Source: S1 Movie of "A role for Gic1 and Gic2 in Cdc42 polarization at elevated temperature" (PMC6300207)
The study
The authors use live imaging of haploid budding yeast (Saccharomyces cerevisiae) to ask what Gic1 and Gic2, two related proteins that bind the active form of the polarity GTPase Cdc42, do in the cell.

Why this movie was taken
It compares wild-type cells (top strip) with cells lacking both genes, gic1Δ gic2Δ (bottom, representative cells tiled in two rows of three). Cells were arrested in G1 with mating pheromone at 24°C, washed free of it and filmed at 37°C. Green is Whi5-GFP, a cell cycle marker: it is nuclear in early G1, and its exit from the nucleus marks commitment to the cell cycle ("start"). Red is Bem1-tdTomato, a polarity protein. Spinning-disk confocal stacks of 17 planes, 0.5 µm apart, deconvolved and shown as maximum projections; one stack per minute. The clock runs 00:00 to 00:35; the caption calls it min:s, but the 1 min interval and 36 frames suggest h:min. Scale bar 5 µm.

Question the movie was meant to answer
How do the distributions of Bem1 and Whi5 change over time in each cell, and do the two genotypes differ?

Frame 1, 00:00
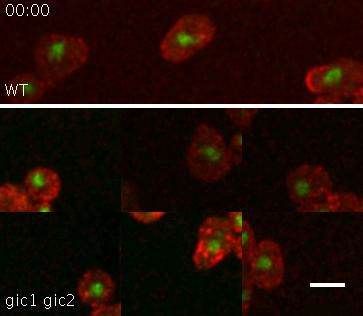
These haploid yeast cells are poised in G1, before the decision to divide and before building a bud. Whi5 sits in the nucleus and represses the SBF-driven G1/S genes. From other work, rising Cln-CDK activity phosphorylates Whi5 and drives it out, and CDK then promotes polarization. At the future bud site, Bem1 scaffolds the Cdc42 activator Cdc24 with a PAK, a kinase that binds Cdc42-GTP, so active Cdc42 recruits more of its own activator and builds a single cortical patch. Gic1 and Gic2 bind Cdc42-GTP, and cells lacking both are known to bud poorly at high temperature. Filming at 37°C therefore asks whether the mutants fail to pass start, to gather Bem1, or to act on a patch already made.

Whi5 is concentrated in the nucleus of every main cell of both genotypes, so none has visibly passed start, as expected just after pheromone arrest. Bem1 is mostly diffuse, with no compact bud-site patch. One wild-type cell carries a broad Bem1 crescent over its narrow tip, probably left from pheromone-induced polarity. One mutant has scattered Bem1 clusters, brighter toward its tapered end, whose meaning is unclear. No clear new bud is visible, so the genotypes start at a similar cell cycle stage.

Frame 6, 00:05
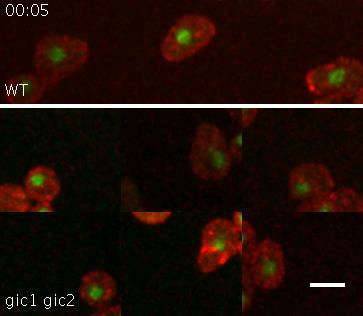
Cells of both genotypes are still before start: Whi5 remains concentrated in every main cell's nucleus, so Cln-CDK activity has probably not yet risen enough to export it. Whi5 looks slightly weaker in a few nuclei, such as the left wild-type cell and the lower-right mutant, but this is close to the frame-to-frame variation and could also be bleaching.

The clearest change is in the wild-type cell with the Bem1 crescent. After a brief rise at 00:01 the cap weakens to about a third of its starting strength by 00:04, staying as a thin crescent on the narrow tip, then partly recovers at 00:05 as brighter spots on the same rim. That fits a cap left from pheromone signalling: with pheromone gone, receptor-driven Cdc42 activation there probably decays and Bem1 returns to the cytoplasm. The tip is never fully cleared, however, so a residual polarity domain may simply be fluctuating.

In the mutant with scattered clusters, Bem1 spots rearrange from minute to minute without one winning out, so this does not look like stable polarization. Elsewhere Bem1 stays diffuse, and the genotypes do not yet differ.

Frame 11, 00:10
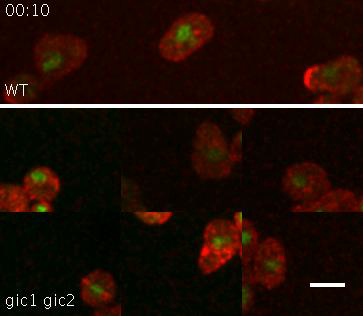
The wild-type cell with the tip crescent is the first to pass start. Its nuclear Whi5 stays strong until about 00:07, is half gone between 00:08 and 00:09, and by 00:10 keeps only about a fifth of its starting excess over the cytoplasm, as expected if Cln-CDK is now driving Whi5 out. Bleaching alone is unlikely, because the middle wild-type nucleus stays bright. The weak crescent on the narrow tip only fluctuates up to 00:09, no stronger than at the start, and then at 00:10 Bem1 roughly triples there into a bright crescent, after most Whi5 has left. That order fits other work in which Bem1 joins active Cdc42 only after Cdk1 is activated (PMC5536948). The cell seems to reuse its pheromone-polarized tip as the bud site.

The middle wild-type cell keeps most of its nuclear Whi5, and the left one has begun to dim; neither has a lasting Bem1 cap. The mutants are entering start too: the upper-middle cell has lost most of its nuclear Whi5, the lower-left, lower-right and upper-right cells nearly half, and the other two less. None has a Bem1 cap, and the tapered mutant's clusters still shift. With one polarized wild-type cell, the genotypes cannot yet be separated.

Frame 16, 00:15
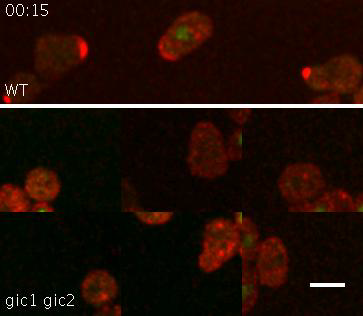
The genotypes now separate: the mutants pass start but build no Bem1 cap. All six mutants lose half their nuclear Whi5 between about 00:09 and 00:11 and nearly all by 00:15. Bleaching is unlikely to explain this, since neighbours of the lower-right mutant keep nuclear Whi5 longer. So Cln-CDK can probably still drive Whi5 out without Gic1 and Gic2.

In wild type, Bem1 rises together with Whi5 exit. The left cell first shows Bem1 at one end at 00:11, when half its Whi5 has gone, and triples it within a minute; by 00:14 to 00:15 it holds a bright cap and no nuclear Whi5. The middle cell starts enriching Bem1 at one end at 00:14 to 00:15, as its Whi5 falls through half; a weaker enrichment at 00:11 did not last. Half exit is the usual definition of start (PMC7328677), so polarization here begins close to start itself. The first polarized cell tightens its crescent into a compact patch, as expected if Cdc42 positive feedback concentrates the site.

Mutant Bem1 forms only small clusters. The upper-right cell's spots are brief, whereas the lower-left cell keeps one weak cluster in the same place from about 00:12 without it growing into a cap. Gic proteins may help such clusters grow, although polarization could simply be delayed.

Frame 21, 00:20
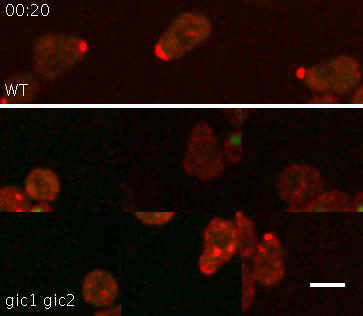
All three wild-type cells have now passed start and hold one Bem1 site each. In the middle cell Bem1 jumps about fourfold into a dense end cap at 00:16, as the last fifth of its nuclear Whi5 leaves. The left cell's broad cap peaks at 00:15 and contracts to a compact patch by 00:18 to 00:19, and its total Bem1 also falls by more than half. Focusing by positive feedback would not by itself remove Bem1, so negative feedback is probably acting as well; in other work septins recruited by Cdc42 inhibit it through its GTPase-activating proteins (PMC3730058). In the right cell, the patch moves outward from the cell body, probably riding the tip of an emerging bud.

The mutants can gather Bem1, but late and poorly. The lower-right cell starts an end patch at 00:18 that is compact by 00:19, some nine minutes after half its Whi5 left, with a weaker spot beside it at 00:20. The tapered cell brightens at its tip from 00:18, yet two clusters on its flank persist and match or exceed the tip at 00:20, so competition has not left a single winner. The lower-left cell keeps its one small cluster in place, fluctuating but never becoming a cap, and the upper three stay mostly diffuse. The Gic proteins therefore probably make polarization more efficient, rather than being strictly required for Bem1 clustering.

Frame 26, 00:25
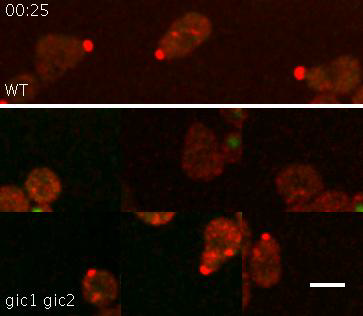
The wild-type cells move from choosing a site to building a bud, while the mutants are still resolving where to polarize. In the middle wild-type cell, the broad Bem1 cap contracts to one compact patch by about 00:23 and loses about half its Bem1, as the left cell's did earlier. The Bem1 signal in the left and right cells sits farther out and grows again, as expected if Bem1 fills small buds enlarging by polarized secretion.

Three mutants now have bright Bem1 sites. The lower-right cell's end patch persists and by 00:23 projects slightly beyond the cell, perhaps an early bud. The tapered cell focuses its tip patch, but two clusters on its flank survive, already for some ten minutes; in other budding yeast, rival clusters resolve within one to two minutes (PMC4728132). The lower-left cell gains a new edge cluster at 00:23, about 13 minutes after half its Whi5 left, at a different place from the cluster it had held since about 00:12. By 00:25 the new cluster is the stronger and the old one is fading, so the cell may be switching sites. The upper three stay unpolarized with Whi5 still out of the nucleus, so passing start does not ensure polarization. Without the Gic proteins, clusters probably grow and outcompete one another less effectively.

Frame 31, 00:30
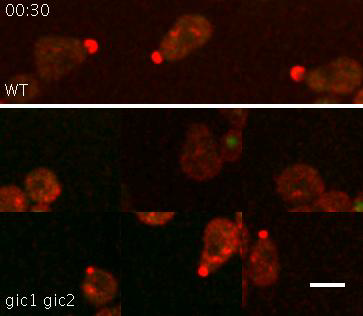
All three wild-type cells are now growing buds, and the best mutants are only beginning to. In the left and right wild-type cells the Bem1 signal enlarges, and by about 00:29 to 00:30 it has a dimmer side facing the mother, so Bem1 probably lines the bud's outer cortex, where Cdc42 would direct secretion. The middle cell's signal has moved off the cell end, consistent with a new small bud.

In the lower-right mutant, the single Bem1 site moves clear of the cell body, strengthening the case for a bud. The lower-left mutant has lost its old cluster by 00:26 to 00:27, but its new edge site does not win at once: it drops at 00:26 to 00:27 while a third cluster on the adjacent flank rises and briefly exceeds it, and by 00:30 the two are similar, with the edge site tighter and projecting slightly. The tapered mutant keeps its tip site while its flank clusters dim for a few minutes without disappearing. Competition therefore still looks slow in both cells. Once a strong site forms, cells without Gic1 and Gic2 can apparently proceed toward budding.

The upper three mutants still lack a dominant site some 15 minutes after Whi5 exit; the upper-left one's edge spots at 00:29 to 00:30 are too weak and brief to call polarization.

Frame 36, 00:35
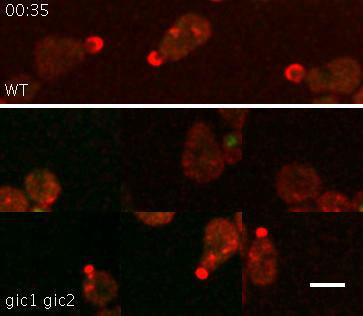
Wild-type buds keep expanding, with Bem1 now visibly spread along their cortex. The left and middle buds go from near-solid signals to crescents on the side away from the mother, while the right bud's crescent becomes a nearly complete ring by 00:35. Active Cdc42 is probably still guiding secretion into the bud, more broadly as its surface grows.

Three mutants follow behind. The lower-left cell's site strengthens and moves clear of the body, supporting a new bud, although another cluster stays just inside the mother. The tapered cell's tip site enlarges and edges outward while its flank spots still shift, and the lower-right bud grows slightly. Strong sites therefore win even where weaker clusters linger.

The upper three mutants end without a dominant Bem1 site, about 20 minutes after Whi5 exit; the upper-left one only has a weak enrichment on one edge that comes and goes. In these few selected cells, start proceeds without Gic1 and Gic2, but Bem1 polarization is delayed or absent. Gic proteins thus probably promote polarity establishment itself; the movie cannot show whether the unpolarized cells would recover later.

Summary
After release from pheromone, yeast cells pass start when Cln-CDK, known from other work, drives Whi5 from the nucleus. Bem1 then normally marks one site where Cdc42 feedback directs budding. At 00:00 every main cell has nuclear Whi5, and most Bem1 is diffuse. Wild-type cells lose half their nuclear Whi5 at about 00:08, 00:11 and 00:14 and the rest within about three more minutes. In each, Bem1 rises steeply within about two minutes of half exit, forms a broad cap, and contracts to one compact patch while its total Bem1 falls by about half or more. These patches move outward on emerging buds, and by 00:35 Bem1 lines the bud cortex as crescents or a near-complete ring.

All six mutants lose half their nuclear Whi5 at about 00:09 to 00:11, within the wild-type range, but Bem1 then forms only weak clusters, some brief and some held in place for ten minutes without growing. Lasting sites appear in three mutants, at about 00:18 to 00:23, and project as probable small buds by 00:35. The upper three never establish a dominant site. Gic1 and Gic2 therefore probably help weak Bem1-Cdc42 clusters grow into one stable site, perhaps by stabilizing Cdc42-GTP on the membrane, as proposed from other work (PMC7328677).

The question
The movie answers this clearly for the displayed cells, and partly for the genotypes. Whi5 goes from nuclear to dispersed in both (00:00 to 00:20), so mutants pass start. Bem1 differs: by 00:20 all three wild-type cells have one strong site, whereas mutants have late, multiple or no sites. At 00:35 three mutants have a dominant site and three do not, about 20 minutes after Whi5 exit. This places the defect mainly in polarity establishment, since mutants that build a strong site appear to bud. The movie cannot give frequencies from nine selected cells, show later recovery, or separate gene loss from its combination with 37°C. The study's companion Cdc42 movie runs longer: there two of six mutants clearly bud and most still have not at 01:19.

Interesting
1. Bem1 rises close to half Whi5 exit in all three wild-type cells (00:10, 00:11 to 00:12, 00:14 to 00:16), but lasting mutant sites come some 7 to 13 minutes after it. CDK activation may normally trigger clustering almost at once, with Gic proteins needed for that prompt response. Moderately sure, from few cells. Test: measure both signals in many cells, including unarrested ones, and with inhibitable CDK.

2. The right wild-type cell's tip crescent weakens to about a third by 00:04 without vanishing, fluctuates, then strengthens sharply at the same tip at 00:10; the tapered mutant also finally polarizes at its narrow end. Mating-induced shape, leftover polarity or persistent cortical cues may bias the bud site. The reuse of the tip is clear; the cause is a guess. Test: compare cells synchronized without pheromone, and delete the bud-site GTPase Rsr1.

3. Bem1 spots persist within mother outlines after a winner forms, in mutants and in the middle wild-type cell (00:25 to 00:35). The tapered mutant's flank clusters coexist with its tip site for over 15 minutes, whereas rival clusters elsewhere resolve in one to two minutes (PMC4728132). They could be losing cortical clusters or internal heat-related assemblies; projection hides depth. Low confidence. Test: inspect single planes with membrane and active-Cdc42 markers, at 24°C and 37°C.

